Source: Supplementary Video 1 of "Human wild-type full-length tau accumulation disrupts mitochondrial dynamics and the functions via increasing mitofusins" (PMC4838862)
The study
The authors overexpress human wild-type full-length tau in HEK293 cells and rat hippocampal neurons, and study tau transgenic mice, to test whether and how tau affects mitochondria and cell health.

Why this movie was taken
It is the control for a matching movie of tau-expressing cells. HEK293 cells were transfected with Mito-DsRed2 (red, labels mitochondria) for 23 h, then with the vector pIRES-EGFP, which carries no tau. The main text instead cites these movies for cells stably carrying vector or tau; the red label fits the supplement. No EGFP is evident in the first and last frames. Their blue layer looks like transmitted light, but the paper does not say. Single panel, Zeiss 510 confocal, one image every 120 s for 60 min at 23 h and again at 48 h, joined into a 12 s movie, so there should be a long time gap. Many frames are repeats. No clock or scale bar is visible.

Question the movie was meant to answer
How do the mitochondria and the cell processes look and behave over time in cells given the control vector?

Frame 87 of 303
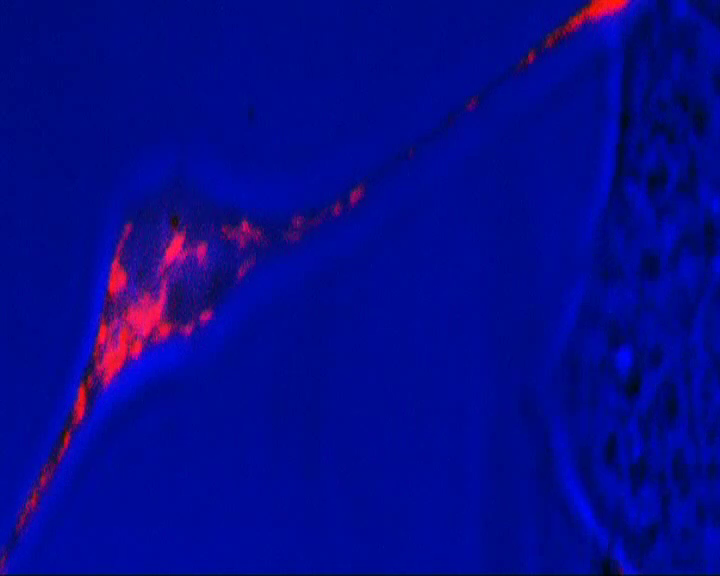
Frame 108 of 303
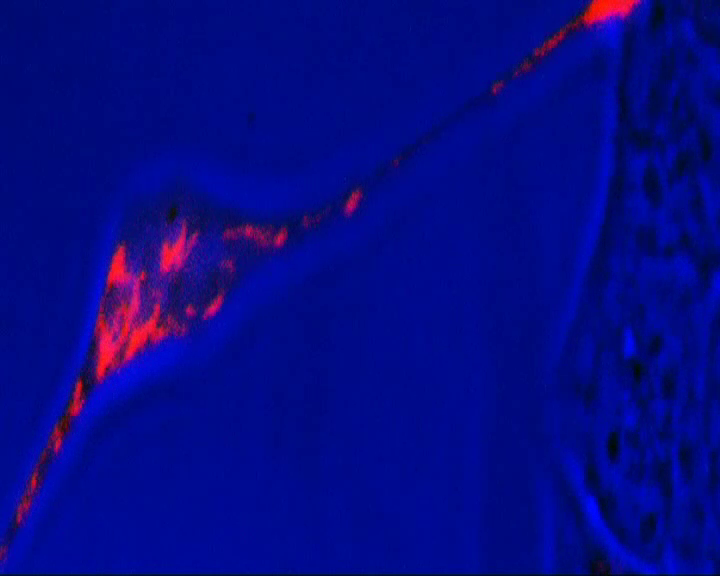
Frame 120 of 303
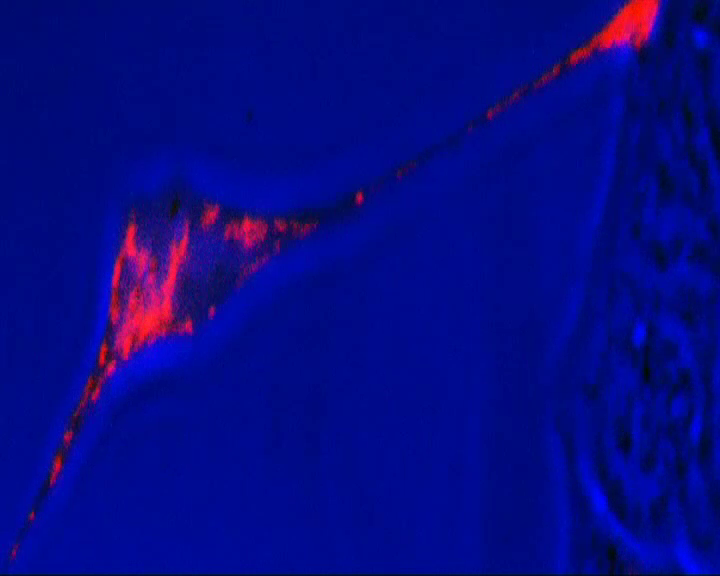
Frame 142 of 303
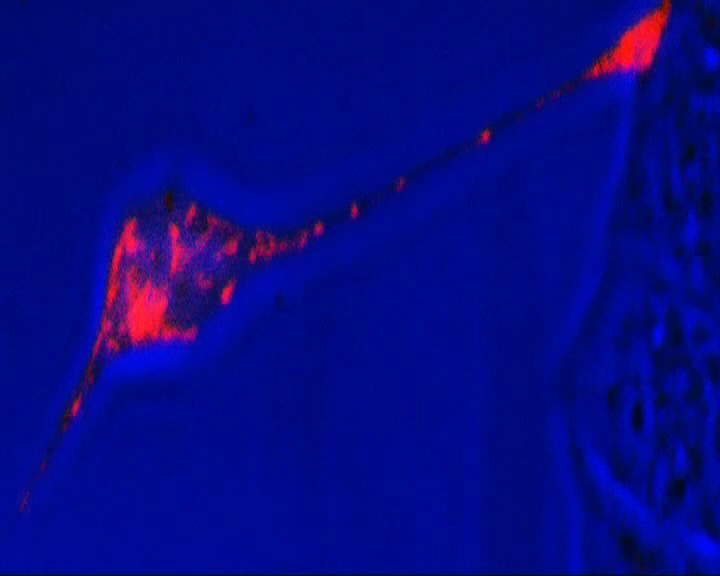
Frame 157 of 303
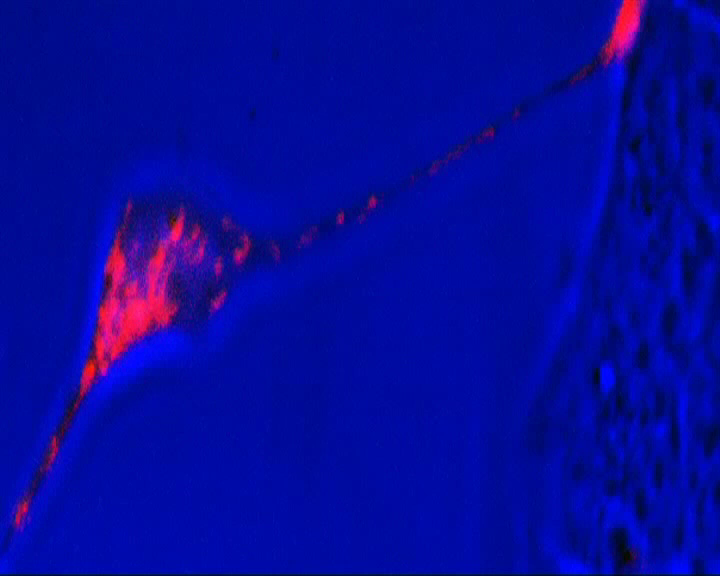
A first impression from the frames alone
The control's later half consists of two overlapping repeats, so the 48 h comparison is absent. Seen: frame 157 returns to the body shape and mitochondrial pattern of about frames 55-57. The earlier summary maps frames 157-224 to 55-122 and 225-303 to 76-156; the present sheets show only the first jump. Inference: file assembly probably reused overlapping sections of one series. A viewer could mistake repetition for healthy persistence a day later, and the late compact mitochondrial mass is followed by an apparent recovery that never happened.

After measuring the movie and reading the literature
Control movie's second half repeats its first
In this control movie of one cell, all 48 images shown after the midpoint are copies of the first 50, so although the caption says recordings from 23 and 48 hours were joined, no second time point can be seen and the movie cannot show that the cell was still healthy a day later.

The movie should show one vector-treated HEK293 cell at 23 h and again at 48 h, so that a viewer can see mitochondria moving and processes still extended a day later. No second time point can be seen. The original microscope files were not available, so the cause, and which session is shown, remain untested.

Each microscope image is held for two to five video frames, giving 98 image slots. The first 50, frames 1-156, form one sequence: the soma stays between two long processes, mitochondria shift along the upper process, and a bright structure at top right changes. At frame 157 the cell jumps back to its state at frame 55, and at frame 225 to its state at frame 76.

All 48 of 48 later slots copy earlier ones, one to one and in order. Their fine mitochondrial pattern correlates at 0.88-0.93. Genuine neighbouring images reach at most 0.24 and held copies give 0.88 or more, so the test tells a copy from the same cell slightly later. An all-frame test agrees. The frames are not byte-identical, most simply because of recompression. The tau movie, decoded in the same way, has no repeats but two forward jumps.

Could the 23 h to 48 h join lie inside the first 156 frames? None of the 49 steps changes the cell by more than about four slots of ordinary change, and the place where a 60 min session would end is among the smoothest. Against this, the three lowest steps fall below the tau movie's first jump, fine mitochondrial correlation drops to near zero at some steps, and the field shifts slightly at frame 9. Short pauses are therefore possible; a day's gap is unlikely.

The best explanation is file assembly: overlapping clips of one series were appended. Matching the tau movie's length is a guess. Pixels cannot tell a slip from a choice. The first reader's 'recovery' is mostly a reset of brightness and the tip; the soma mass hardly changes.

Neither paper nor supplement mentions reuse. The claim that vector cells keep their processes has plotted support in Fig. 3h and Fig. S6. The nearest known work opened is a survey of duplicated figure panels; only the frame map of this file is added. No correction was found in the searchable literature.

This is an artefact in one file. Frames after 156 should not be used as a 48 h control or for measuring mitochondrial dynamics.

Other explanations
1) Frames after 156 are genuine later images of a stable cell (<0.01). Against: genuine neighbours reach fine red r <=0.24, late frames match at 0.88-0.93, 48 of 48 in order. For: not byte-identical, which recompression explains.
2) Codec or decoder fault (about 0.02). Against: the tau movie, decoded the same way, has no repeats; the cuts are clean. Not wholly excluded without the original upload.
3) Deliberate replay for viewing (perhaps 0.2; a cause of the same artefact, not an alternative to it). Against: captions and text mention none and the clips do not restart at frame 1. Cannot be tested from pixels.
4) A 23 h/48 h join hidden in frames 1-156 (about 0.05). For: lowest coarse red steps 0.79-0.83, fine red near 0 at three steps, a 4.2 px shift at frame 9. Against: those steps equal about 4 slots of genuine change, a 30-slot separation gives 0.58, the nominal boundary is among the smoothest stretches, and cell outline, processes and neighbour carry on across the lowest steps.

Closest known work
Nearest opened: PMC4941872 (Bik et al. 2016), duplicated figure panels in 20,621 papers; same: identical images presented as different conditions ('simple duplication'); differs: figure images, and the passages I read do not treat video frames or this paper. Left as new: only the frame map of this one file. PMC4838862 (source, opened): does not report it. PMC13187463 (opened): a 2026 correction of a loading control in another tau paper sharing an author; different article and defect, not evidence here. PMC4951217 (not opened, listed): tau and mitophagy, no bearing. Searches found no correction or retraction of the source, but cover only PMC titles and abstracts, so a notice or comment elsewhere may exist.

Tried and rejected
Byte hashing: no repeats found (303 distinct hashes), useless after recompression. Cell-free background noise: too weak. Threshold 2 on the tau movie gave 53 slots and was rejected; 1.5 gave 97, and the verdict uses a threshold-free all-frame test. Fine red correlation as a continuity test: rejected, since mitochondria move too much between genuine images (down to -0.01 at frame 23); coarse red used instead. First reader's 'late compact mass, then recovery': weak, since soma red spread is 25.5 at frame 155 and 26.0 at 157 (half-res px); what resets is the tip at top right (680 to 407 px above threshold) and blue brightness (128 to 154).

